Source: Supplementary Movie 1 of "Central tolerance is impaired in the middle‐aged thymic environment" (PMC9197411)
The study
The authors use live mouse thymic slices, two-photon microscopy and flow cytometry to ask how the age of the thymic environment affects developing T cells, including their migration, negative selection and regulatory T-cell induction.

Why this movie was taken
CD4 single-positive thymocytes from 1-month-old (red, CMTPX dye) and 12-month-old (blue, Indo1AM dye) mice were placed together on a 400 µm slice of a 1-month-old pCX-EGFP thymus (green, slice tissue) for at least 1 h before imaging. A companion movie uses a 12-month-old slice; the frames carry no age label, so the slice age comes from the caption. Left panel: fluorescence. Right panel: same field with cell tracks coloured by elapsed time (blue early to red late, see colour bar); track colours do not indicate thymocyte age. The authors tell cortex from medulla by cell morphology and EGFP intensity, but neither is labelled here. Maximum intensity projection through 40 µm (5 µm steps), every 15 s for 15 min; printed clock. Scale bar 100 µm.

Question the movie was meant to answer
Where are thymocytes of each age located in a young slice, and how do they move?

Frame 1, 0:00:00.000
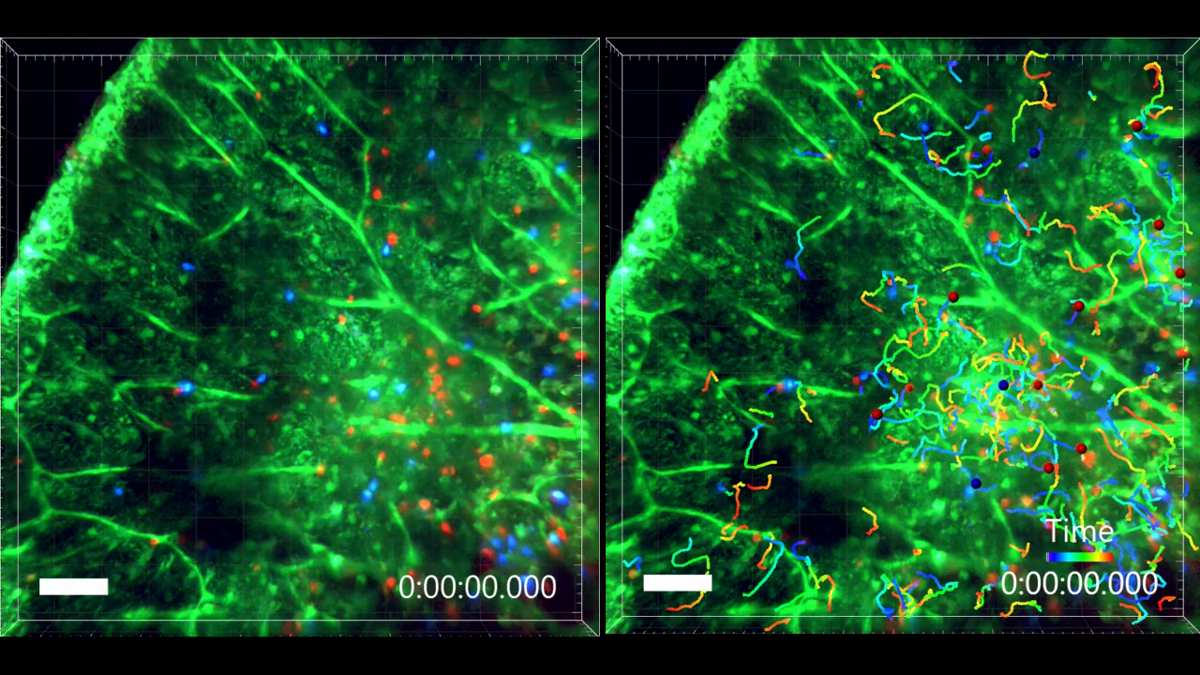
The thymus is where T cells mature: in the cortex, thymocytes are positively selected, and those becoming CD4 single-positive normally gain CCR4 and later CCR7. CCR7 and its ligand CCL21 are needed to gather mature cells in the medulla, whereas the youngest CD4 cells still roam both zones [PMC10325719, PMC12717634]. In the medulla they crawl among epithelial and dendritic cells, scanning self-antigens; strong self-recognition leads to deletion or diversion into regulatory T cells. This experiment separates the age of the thymocyte from the age of its environment, by letting CMTPX-labelled young and Indo1AM-labelled 12-month-old CD4 cells share one young, EGFP-expressing slice.

After at least an hour on the tissue, thymocytes of both ages are already unevenly distributed. They are sparse beneath the bright capsule-like edge and crowded deeper inside, where EGFP is more intense and diffuse. The sparse outer zone is probably cortex and the crowded interior medulla, the distribution chemokine-guided entry would produce, though cell retention could also contribute. Long branching EGFP strands, probably vessels with their surrounding stroma, cross the tissue. Both ages intermingle in the interior: young cells form a short column near the thick strand, two Indo1AM cells lie beside an EGFP-bright, irregular cell, and a tight Indo1AM group lies deepest. Relative numbers mean little without the input ratio.

One image cannot show movement, but the pre-drawn tracks summarise the recording: many interior paths are winding and overlapping, consistent with local scanning, and a few cells also travel in the outer zone.

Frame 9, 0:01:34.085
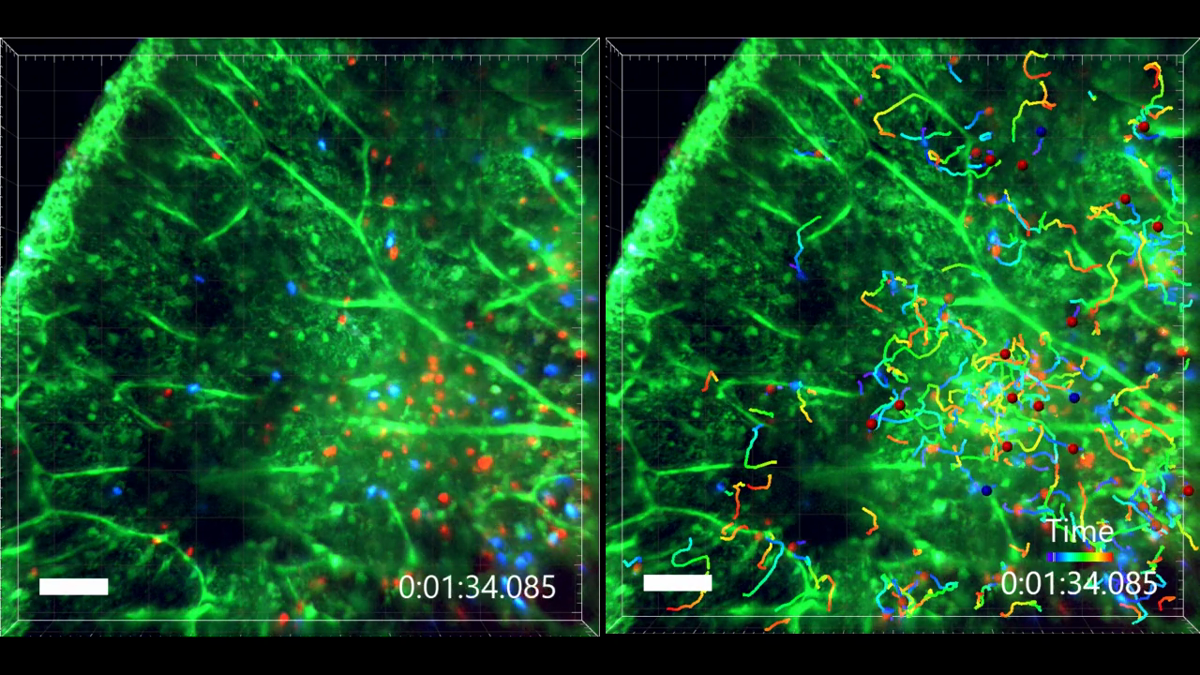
Thymocytes of both ages are actively crawling while their overall distribution stays the same. The EGFP strands hold still, so these displacements are cell migration, not slice drift. Inside the crowded zone, one CMTPX-labelled young cell leaves a strand's tip and travels about 30 µm in 94 s, mostly in the first 45 s. A 12-month-old Indo1AM cell leaves another strand more steadily, covering about 20 µm. In the outer zone, two adjacent cells of different ages separate, and another Indo1AM cell moves inward, so older cells can still migrate in young tissue. The densest Indo1AM group also stirs: its members stay together but change places, one moving about 20 µm to join another.

Close to half of the tracked interior cells shift less than 5 µm, including a large CMTPX cell and the two Indo1AM cells beside the EGFP-bright, irregular cell. In thymic slices generally, chemokine signals through Gαi-coupled receptors promote actin-driven migration, while thymocytes activated by antigen migrate more slowly and tortuously [PMC6525199]. The stationary cells here could be engaging presenting cells, but tight confinement, poor health or movement in depth hidden by the projection would look similar.

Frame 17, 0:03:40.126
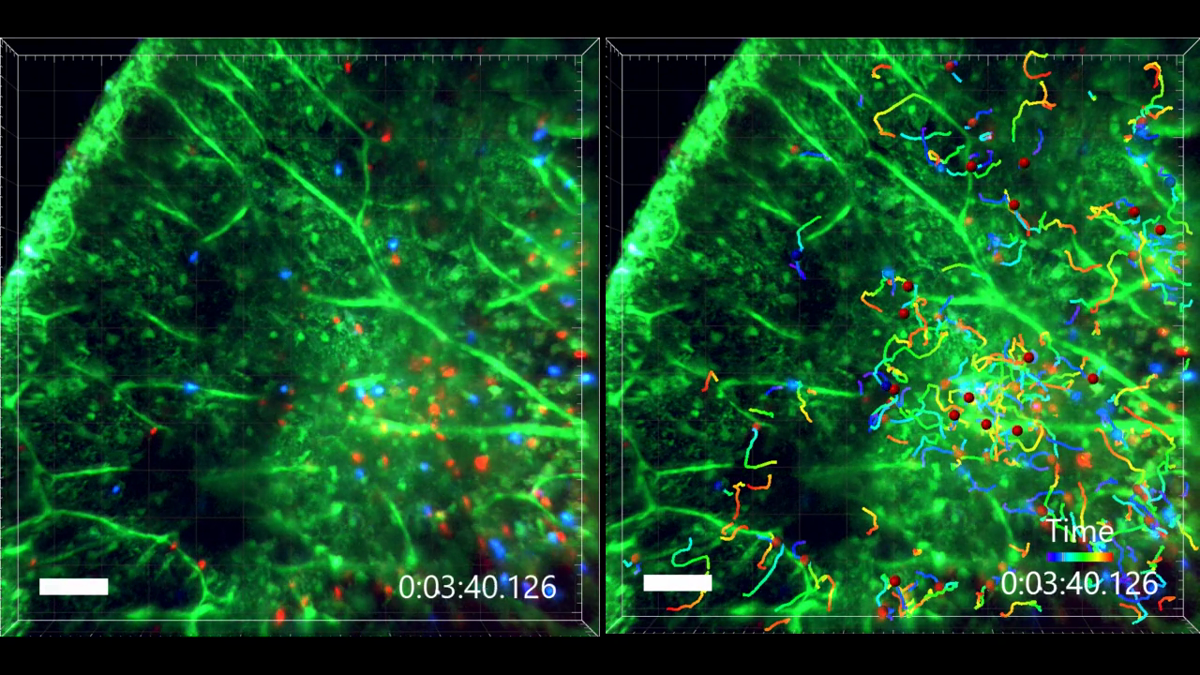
The interior thymocytes keep crawling in a stop-and-go way, exchanging neighbours within the crowded, probably medullary zone. Beside the thick, straight EGFP strand, what looks like one stretched Indo1AM cell at 2:05 to 2:21 resolves by 2:53 into two: one stays behind while the other crosses the strand, above or below it, and stops on the far side about 40 µm from its start. Two older cells were probably stacked in depth, one resting and one leaving, although a cell division cannot be excluded.

Nearby, the column of young CMTPX cells breaks into a looser scatter, and by 3:40 a young cell lies against the pair of Indo1AM cells that has barely moved beside the EGFP-bright, irregular cell. A stationary bright cell holding thymocytes of both ages could be a presenting cell; antigen-activated thymocytes in slices do linger near theirs [PMC6525199]. Its identity is unknown, and proximity does not prove contact.

Deeper, the dense Indo1AM group loosens from four closely packed cells to two adjacent ones, the others moving apart or changing depth. The large CMTPX cell remains fixed while its neighbours rearrange. At about 20 µm across it is far larger than the surrounding thymocytes, so it may be a blast, a clump or a phagocyte carrying dye. In the outer zone, one Indo1AM cell travels about 30 µm while another stays against a strand.

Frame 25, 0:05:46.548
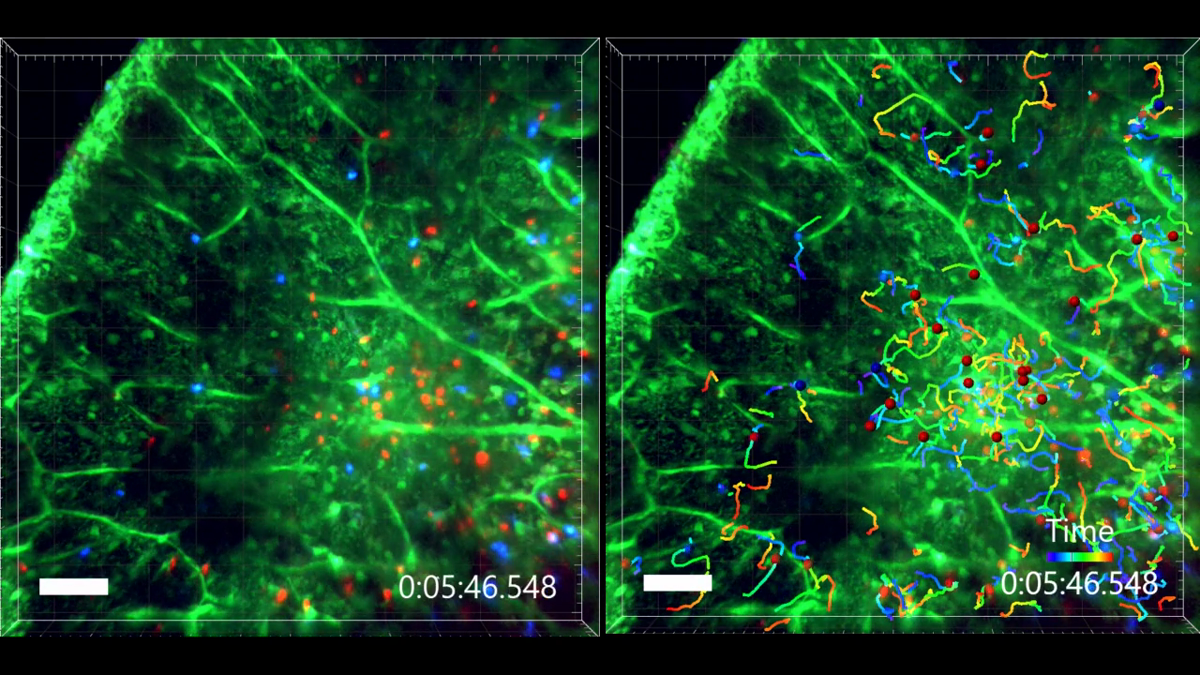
Interior thymocytes keep searching locally, and young CMTPX cells now spread through the border of the EGFP-bright, probably medullary zone, where their number rises from about ten to about fourteen. Some crawl there: one young cell leaves the dim tissue outside the border and travels about 55 µm into the bright zone, at roughly 25 µm/min, while others come from the interior or from other depths. Another young cell covers nearly 50 µm, passing the tip of the EGFP-bright, irregular cell. The movers share no common direction, so this looks like dispersal rather than a pull toward one place.

At the bright cell, the same two Indo1AM cells remain and a young cell sits wedged between them from about 4:59 to 5:46. Two other young cells stay side by side over the same period, barely advancing. Moving and stationary cells so close together argue against a shared steep chemokine gradient steering them now. It fits random scanning in a chemokine-rich medulla, interrupted by local contacts, perhaps around a presenting cell.

In the outer zone, one Indo1AM cell travels about 25 µm roughly parallel to the capsule, another goes about 30 µm toward it, and the strand-associated one stays put. The deep Indo1AM group no longer exists as a dense cluster: only a touching pair and a single cell nearby remain clear. The large CMTPX cell has not moved.

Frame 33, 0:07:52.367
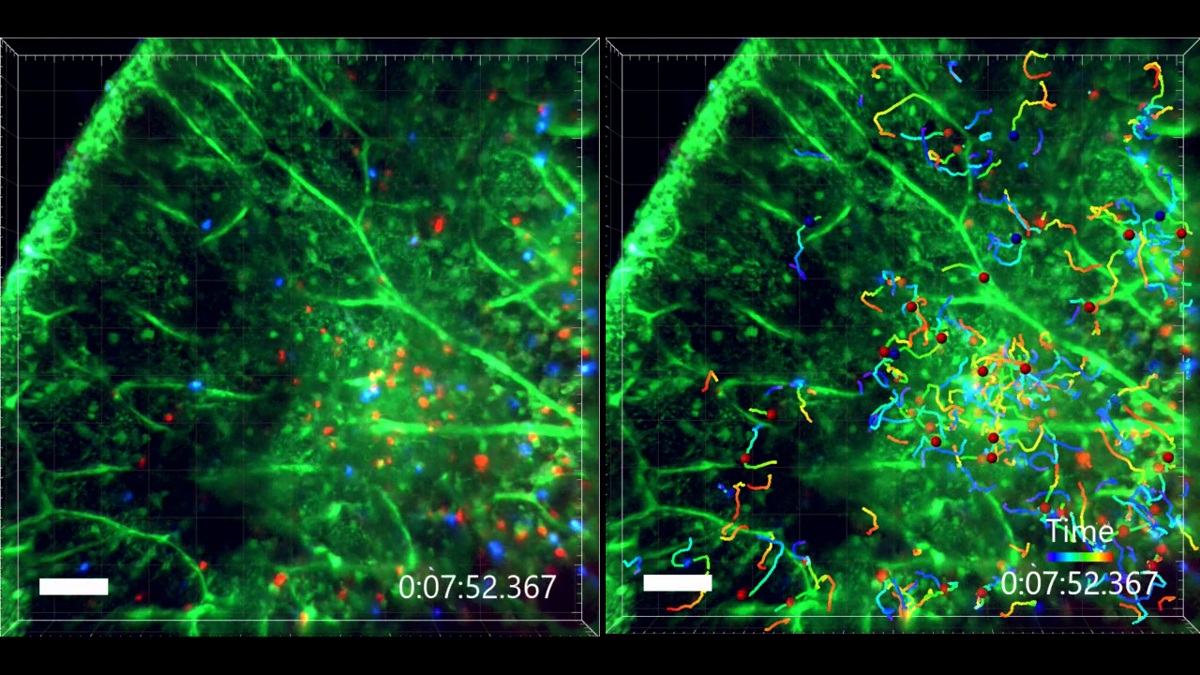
Thymocytes of both ages are still crawling independently, and the cortex-to-medulla pattern has not changed, so local searching continues without visible net recruitment. The fastest mover is a young CMTPX cell in the outer zone: elongated, it leaves the side of a branching strand and runs about 70 µm almost straight, near 35 µm/min, roughly parallel to the capsule. Another young cell covers about 35 µm the same way, while a 12-month-old Indo1AM cell advances about 25 µm in the opposite sense beside a short EGFP strand, mostly late in the interval. These cells can clearly migrate, but they share no inward course, so they are probably not being steered toward the medulla now. A shallow local gradient is one possible reason; another is immaturity, since semi-mature CD4 cells respond only weakly to CCR7 ligands [PMC10325719].

In the interior, the two Indo1AM cells still sit at the EGFP-bright, irregular cell with a young cell between them, so this mixed-age association now outlasts the brief pauses of its neighbours. Several young cells at the crowded zone's margin creep only 15–25 µm over two minutes, fitting slow, interrupted scanning. The large CMTPX cell and the strand-associated Indo1AM cell remain fixed, whether from antigen engagement, trapping or poor health.

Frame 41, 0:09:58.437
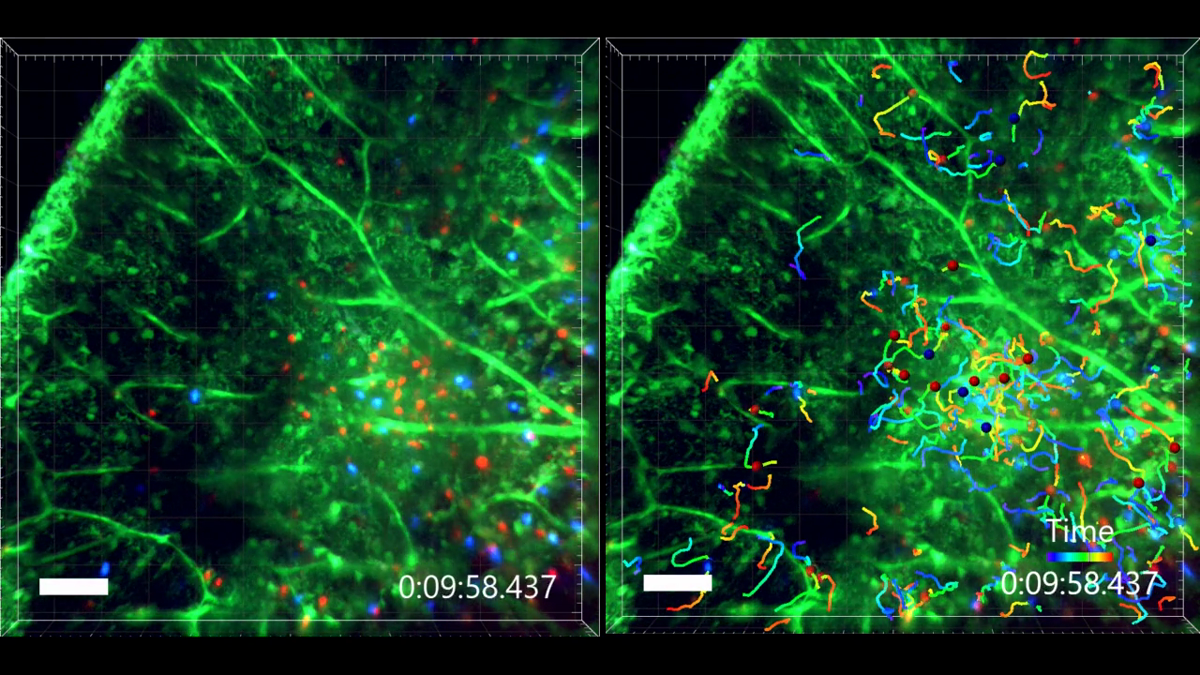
Thymocytes of both ages continue independent, stop-and-go searching, and an older cell now shows that it can migrate as briskly as its young neighbours in this young tissue. At the margin of the crowded, probably medullary zone, an Indo1AM cell leaves the side of a CMTPX cell and travels about 50 µm deeper, slowing between about 9:10 and 9:42 before advancing again. Its young neighbour drifts about 30 µm on a different course, while another CMTPX cell leaves the thick strand and goes nearly 50 µm outward. These opposing paths again fit local scanning better than a common chemokine pull.

The mixed-age group at the EGFP-bright, irregular cell begins to break up: its two Indo1AM cells, together since the first frame, drift about 30 µm apart by 9:58. A stay of some nine minutes that ends on its own suggests a reversible contact or niche rather than death. Deeper in the zone, a young cell travels about 50 µm and stops against an older one by 9:26, and another young-and-older pair keeps within about 20 µm of each other. In the outer zone, two young cells move 20–25 µm oppositely, one toward the capsule and one inward.

The large CMTPX cell stays in place, while the strand-associated Indo1AM cell creeps about 15–20 µm.

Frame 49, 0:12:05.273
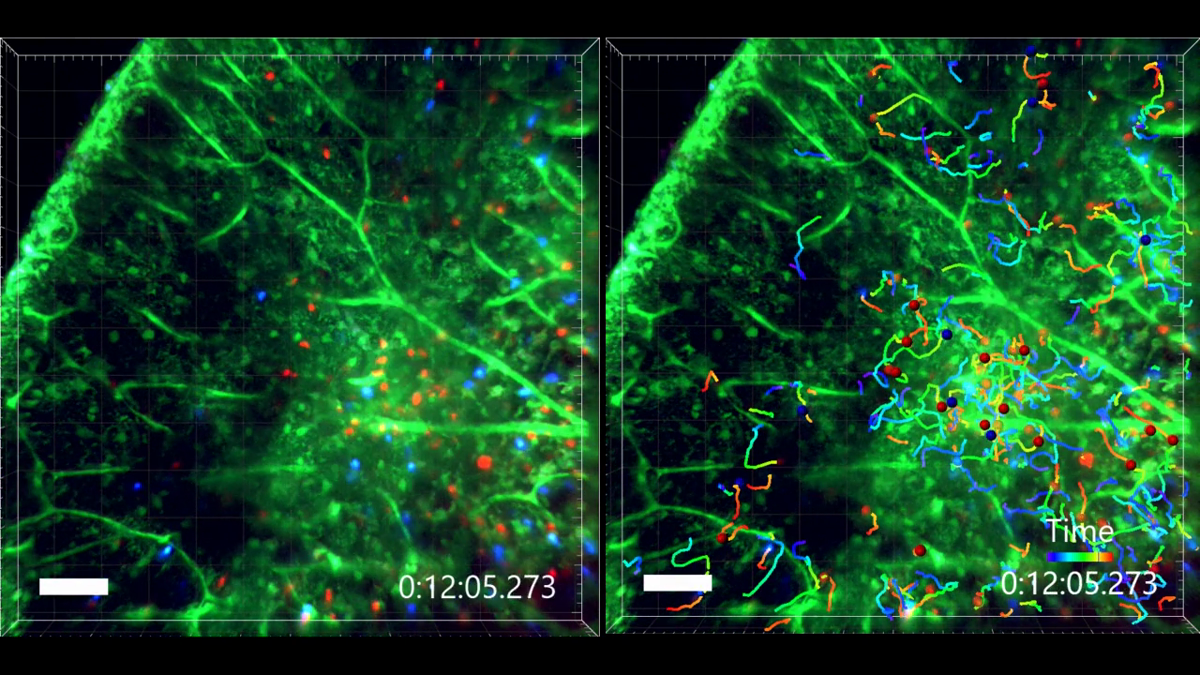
Thymocytes of both ages are forming and dissolving brief associations as they search, so the crowded zone keeps its cells while their neighbours change. Deep in the tissue, a young CMTPX cell leaves the Indo1AM cell it lay against at 9:58 and, about 25 µm on, lies against a second one by 10:45 before fading from view, as a cell scanning one site after another would. At the zone's margin, two young cells converge by 10:45 and stay together through 12:05. Other associations last: a young and an older cell near the deep edge remain side by side, and one Indo1AM cell stays within about 20 µm of the EGFP-bright, irregular cell while its former partner fades. Shared antigen-presenting cells or narrow passages could hold such cells, but projection cannot prove contact.

Meanwhile, one young cell moves steadily for about 55 µm and one Indo1AM cell for about 40 µm, so slowing remains local. In the outer zone, the strand-associated Indo1AM cell moves about 25 µm, mostly after 11:02, and dims, probably changing depth; its long stay was reversible. The large CMTPX cell is still rounded and in place.

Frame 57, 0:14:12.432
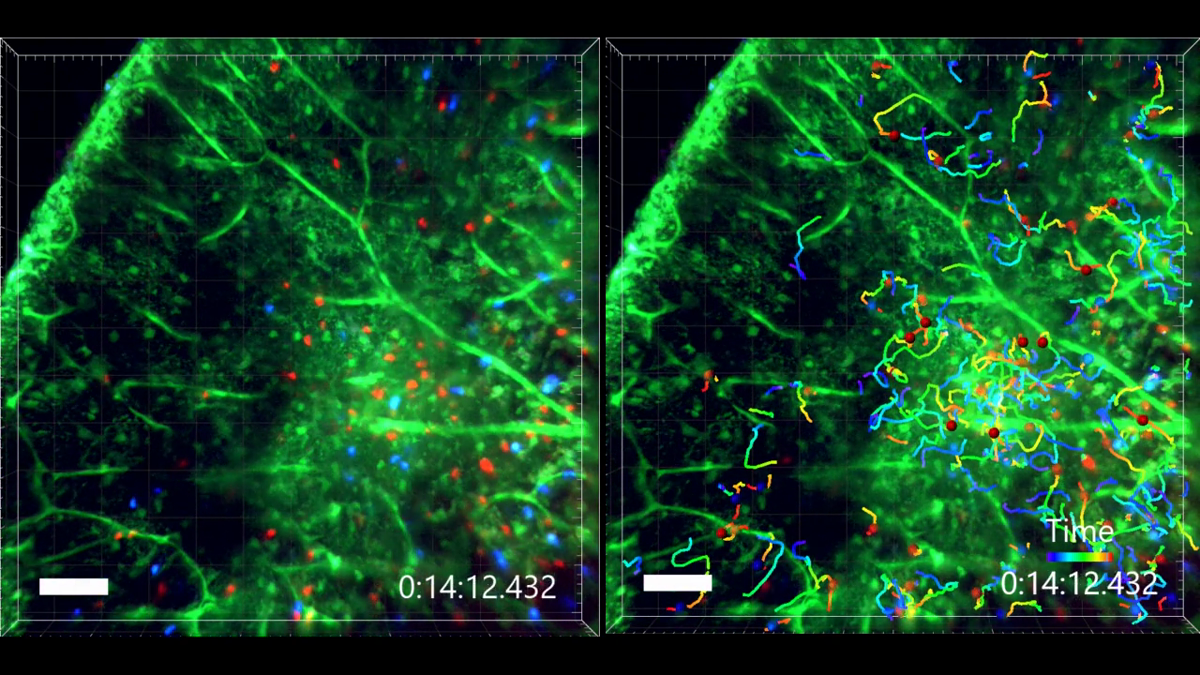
Thymocytes of both ages keep searching to near the end of the recording, and the crowded, probably medullary zone still holds its cells through continual local rearrangement, with no net influx. At its margin, one young CMTPX cell starts moving after about 12:52 and advances roughly 25–30 µm toward another that barely shifts, cutting their gap from about 55 to 30 µm. Deeper in, a young cell crosses about 50 µm to reach two others. Another travels about 50 µm toward the thick strand, near 25 µm/min, passing close beside a slower Indo1AM cell on the way. Movers and resters sharing one small neighbourhood again suggests local, cell-by-cell control of pausing.

Indo1AM cells move too: one at the zone's outer border creeps about 20 µm inward, and one in the outer zone goes about 25 µm roughly parallel to the capsule.

The large CMTPX cell, round and fixed until now, starts to change: from about 13:24 it elongates, becoming about one and a half times as long as wide, and it has shifted about 5 µm by 14:12. Renewed polarisation makes a dead cell or inert clump less likely, although a passive push from its surroundings could also deform it. A young environment thus supports motility in both ages; whether their speeds differ needs measurement across all tracks.

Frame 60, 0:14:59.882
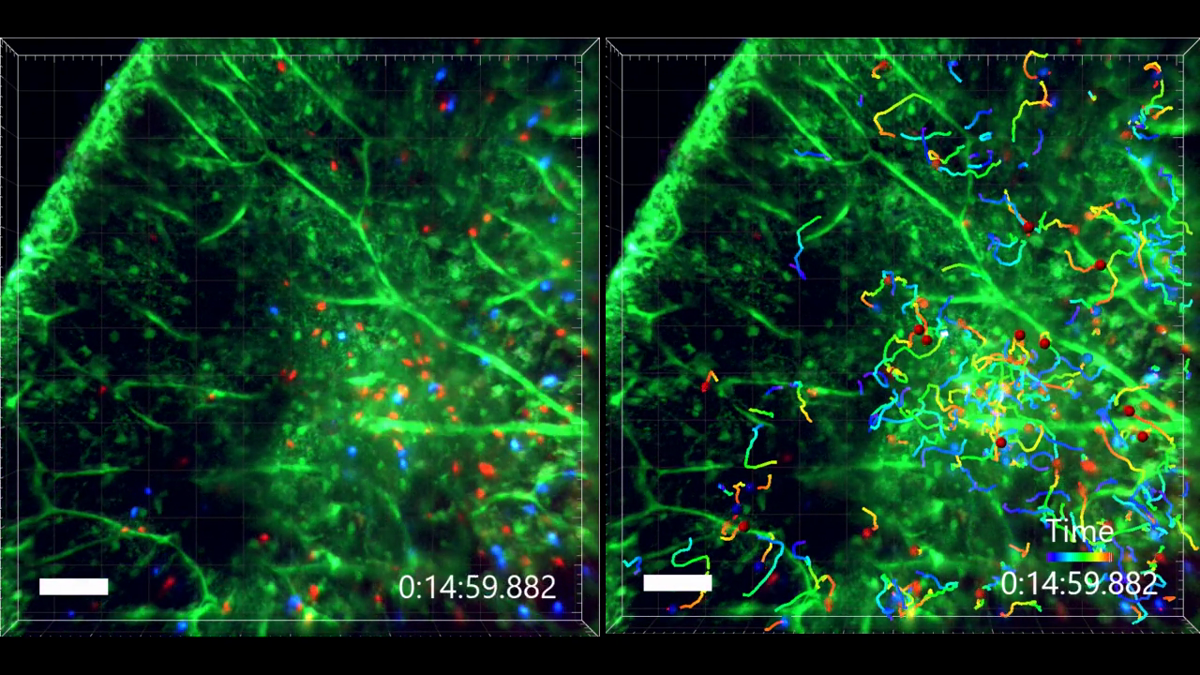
Thymocytes of both ages end the recording still gathered in the crowded, probably medullary zone, where mobile cells continue local searching beside resting ones. The briskest interior mover is an older cell: an Indo1AM cell near the thick strand elongates and travels about 33 µm in 47 s, near 40 µm/min, ending against the far side of a young CMTPX cell. Closer to the zone's border, another young cell comes to lie against a second Indo1AM cell. Old donor cells can thus move fast in young tissue and still stop beside young ones, although overlap in projection does not prove contact.

One young CMTPX cell near the thick strand moves steadily for about 25 µm into the space between two strands. Another, deeper in the tissue, goes about 20 µm the other way, mostly in the last 30 s. Such opposing, uneven paths still fit scanning better than a shared chemokine pull. An Indo1AM cell below the strand stays put, whereas the large CMTPX cell, still elongated, creeps another 5 µm, so it was not permanently immobile.

Over 15 min, then, the young slice retains and supports migration of both ages, probably through medullary chemokines. The movie tests neither CCR7 nor antigen recognition, and equal age-specific speed or medullary entry would need track statistics and input ratios.

